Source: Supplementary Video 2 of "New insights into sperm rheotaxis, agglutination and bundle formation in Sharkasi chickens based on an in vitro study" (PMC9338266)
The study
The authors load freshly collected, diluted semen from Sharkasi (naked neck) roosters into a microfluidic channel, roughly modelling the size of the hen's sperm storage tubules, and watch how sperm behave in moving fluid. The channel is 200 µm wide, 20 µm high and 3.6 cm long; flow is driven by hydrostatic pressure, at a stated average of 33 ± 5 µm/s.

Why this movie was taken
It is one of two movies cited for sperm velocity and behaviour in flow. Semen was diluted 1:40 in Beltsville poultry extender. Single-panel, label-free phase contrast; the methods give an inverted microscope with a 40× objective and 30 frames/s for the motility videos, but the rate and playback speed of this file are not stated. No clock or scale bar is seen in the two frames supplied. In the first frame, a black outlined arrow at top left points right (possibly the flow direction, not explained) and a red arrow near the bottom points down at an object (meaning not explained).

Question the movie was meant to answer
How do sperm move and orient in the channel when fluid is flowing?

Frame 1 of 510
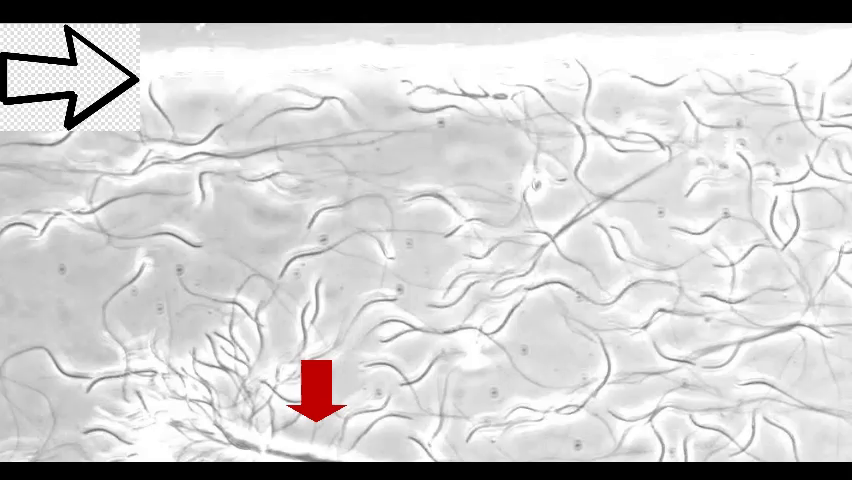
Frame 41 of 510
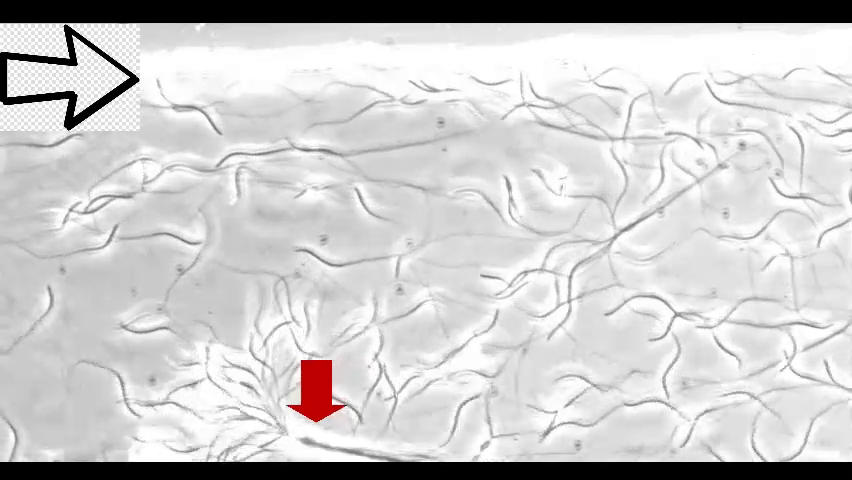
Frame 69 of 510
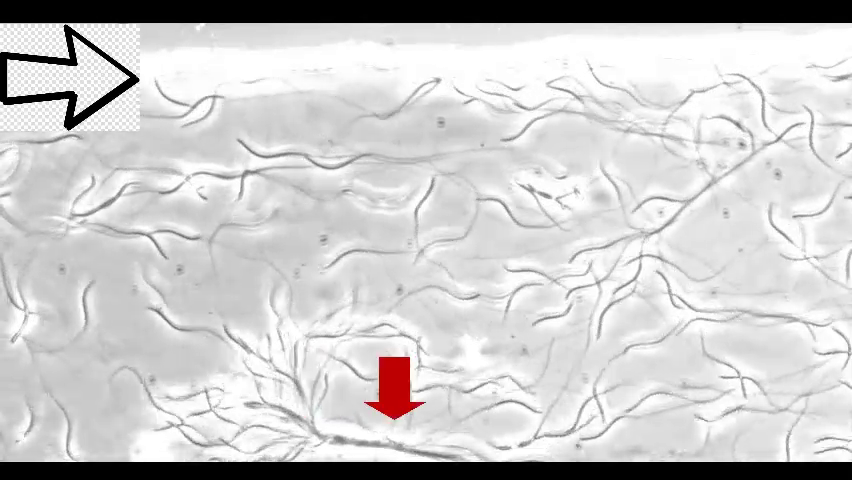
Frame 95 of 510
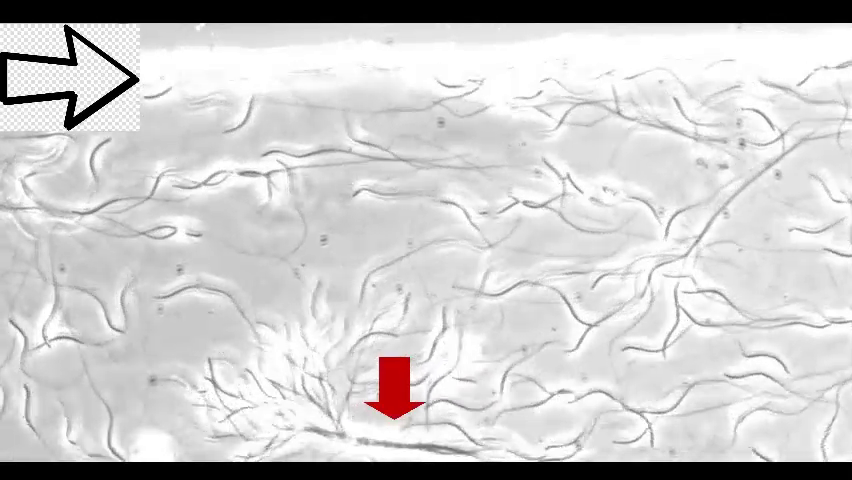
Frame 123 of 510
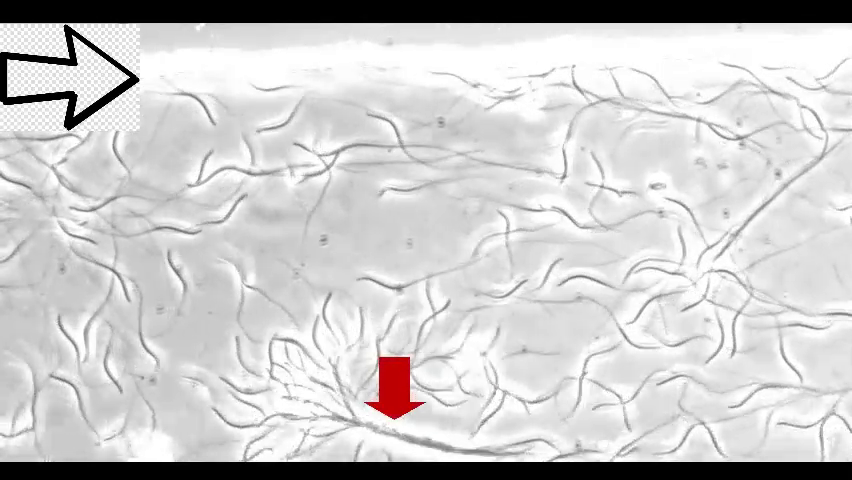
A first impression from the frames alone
The tail-bundled fan also moves across the channel, toward the side where most of its heads stand. Seen: while the fan drifts downstream, the point where its flagella merge also shifts away from the lower edge of the field, by more than one head-and-midpiece length over the movie. Most heads stand on the interior side of the stalk. The star-shaped tangle's node stays nearly level over frames 253-407, and the compact dark body moves the other way. Inference: the fan's thrust may not cancel fully, as my notes suggested. A one-sided spray could give net sideways propulsion, so a bundle that loses to the flow could still change lane. Stalk rotation, lift away from a surface or tilted streamlines could do the same.

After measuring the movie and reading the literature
Sperm fan drifts obliquely, like its surroundings
One clump of rooster sperm joined by their tails slides slightly sideways as the flow carries it, but the other sperm in the field drift on average at the same slant and the channel lies tilted in the picture, so there is no evidence that one-sided swimming pushes it.

The tests that would settle this, tracer beads and immobilised bundles, do not exist in these movies. What follows concerns one fan in one movie.

Rooster sperm of this strain stick together by their tails. Here one such clump, a fan of beating heads on a thick stalk, is carried downstream. The first reader saw that it also moves across the channel and wondered whether an uneven spray of heads pushes it sideways.

The sideways motion is real. Fixed specks do not drift. All 5 of 5 points followed along the stalk rise, by 22 to 34 px over 470 to 575 px of travel, so it is not just a pivot. Two parts of the description are too strong. The shift is about half to nine-tenths of a typical dark head segment (median 38 px), not clearly more than one. The one-sidedness is confounded by framing: at first only about 15 px below the neck is visible; near the neck, heads are denser above in 6 of 9 windows and below in 3.

The thrust idea gains no support from the available controls. The rest of the field drifts at a slope of -0.049 (CI -0.067 to -0.031), the stalk at -0.045 to -0.058; the difference is -0.005 (CI -0.026 to 0.015). The fan rises faster than the field in only 4 of 8 sixty-frame windows and 7 of 17 thirty-frame windows, and its lateral speed does not follow the spray significantly (best rho 0.41, p=0.11). The wall itself lies tilted at about -0.028 in the picture, which accounts for about half of the neck's shift. In the one other movie with such a fan, Video 4, a fan with heads on both sides drifts as obliquely, -0.062.

Several measurements go against a simple 'carried by the stream' account. Fan and field do not speed up and slow down together. The field is uneven, steeper in the lower lane than near the wall. The small dark body moves downwards. Video 1 is level. The neighbours are live sperm. So only the time averages agree, and the cause of the drift beyond the wall tilt is untested. A fan pulling along its tilted stalk while losing to the flow would gain 4 to 12 px sideways by arithmetic.

I found no cross-channel motion in the source paper's text or Figs 1-3. That geometry decides whether thrusts add or cancel is known from deer-mouse sperm (PMC4123693). The label 'artefact' covers the tilt and the crop; the remainder is drift that, on average, the surroundings share. Sideways thrust is not excluded, only not shown.

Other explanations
1) Axial pull on a tilted stalk (about 15%): the heads lead up and upstream and the stalk lies about 9 deg off the frame axis; lagging its surroundings by 0.05-0.15 px/frame would give 4-12 px sideways in 510 frames (arithmetic), against 9-17 px left after wall correction. Against: the stalk is no more oblique than its surroundings. 2) Net sideways thrust from a one-sided spray (about 10%): direct test, lateral speed against spray: upper spray density rho 0.13 (p=0.61, n=17) and 0.26 (p=0.53, n=8); above-minus-below asymmetry rho 0.41 (p=0.11, at most 17 windows) and -0.05 (p=0.91, at most 8). The 0.41 leans its way but is not significant, asymmetry is cropped early, and the test has little power. Also against: no average excess, and a two-sided fan drifting as obliquely. 3) Stalk rotation alone (under 5%): rejected, points up to 130 px along the stalk rise too; it adds to the neck shift. 4) Camera drift (under 2%): specks static. 5) Lift, wall effects or tethers to other threads (about 8%): not testable here.

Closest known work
Nearest: PMC9338266 (opened): same movie, bundles in flow, heads as motors; no sideways analysis. PMC9640612 (opened, keyword passages): same group and strain, bundles move parallel along the channel walls with or against flow; no fan or lateral measure. PMC4123693 (opened, keyword passages): Peromyscus aggregates, asymmetric ones move and star-shaped ones are slow because cell velocities cancel; same principle as the proposed imbalance, but head-linked mouse sperm and no flow. PMC7351478 and PMC4031982 (search results only, not opened): rheotaxis of single bacteria and mammalian sperm. What is left as new: only a measured oblique path of one fan, not distinguishable on average from its surroundings.

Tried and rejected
First stalk trace locked onto the red arrow; redone with it masked. Lower halo edge gave an unreliable wall slope (residual 11 px, opposite sign); the outer edge was used. Video 6 upper wall tilts -0.041, but the lower-wall fit failed, so neither was used. A combined script gave no output; split into checks. First dark-segment measure failed, redone. Video 4 blocks left of x=200 gave no usable background slope (n=46, -0.006, CI -0.174 to 0.111). Window-by-window agreement of fan and field was tested and not found.

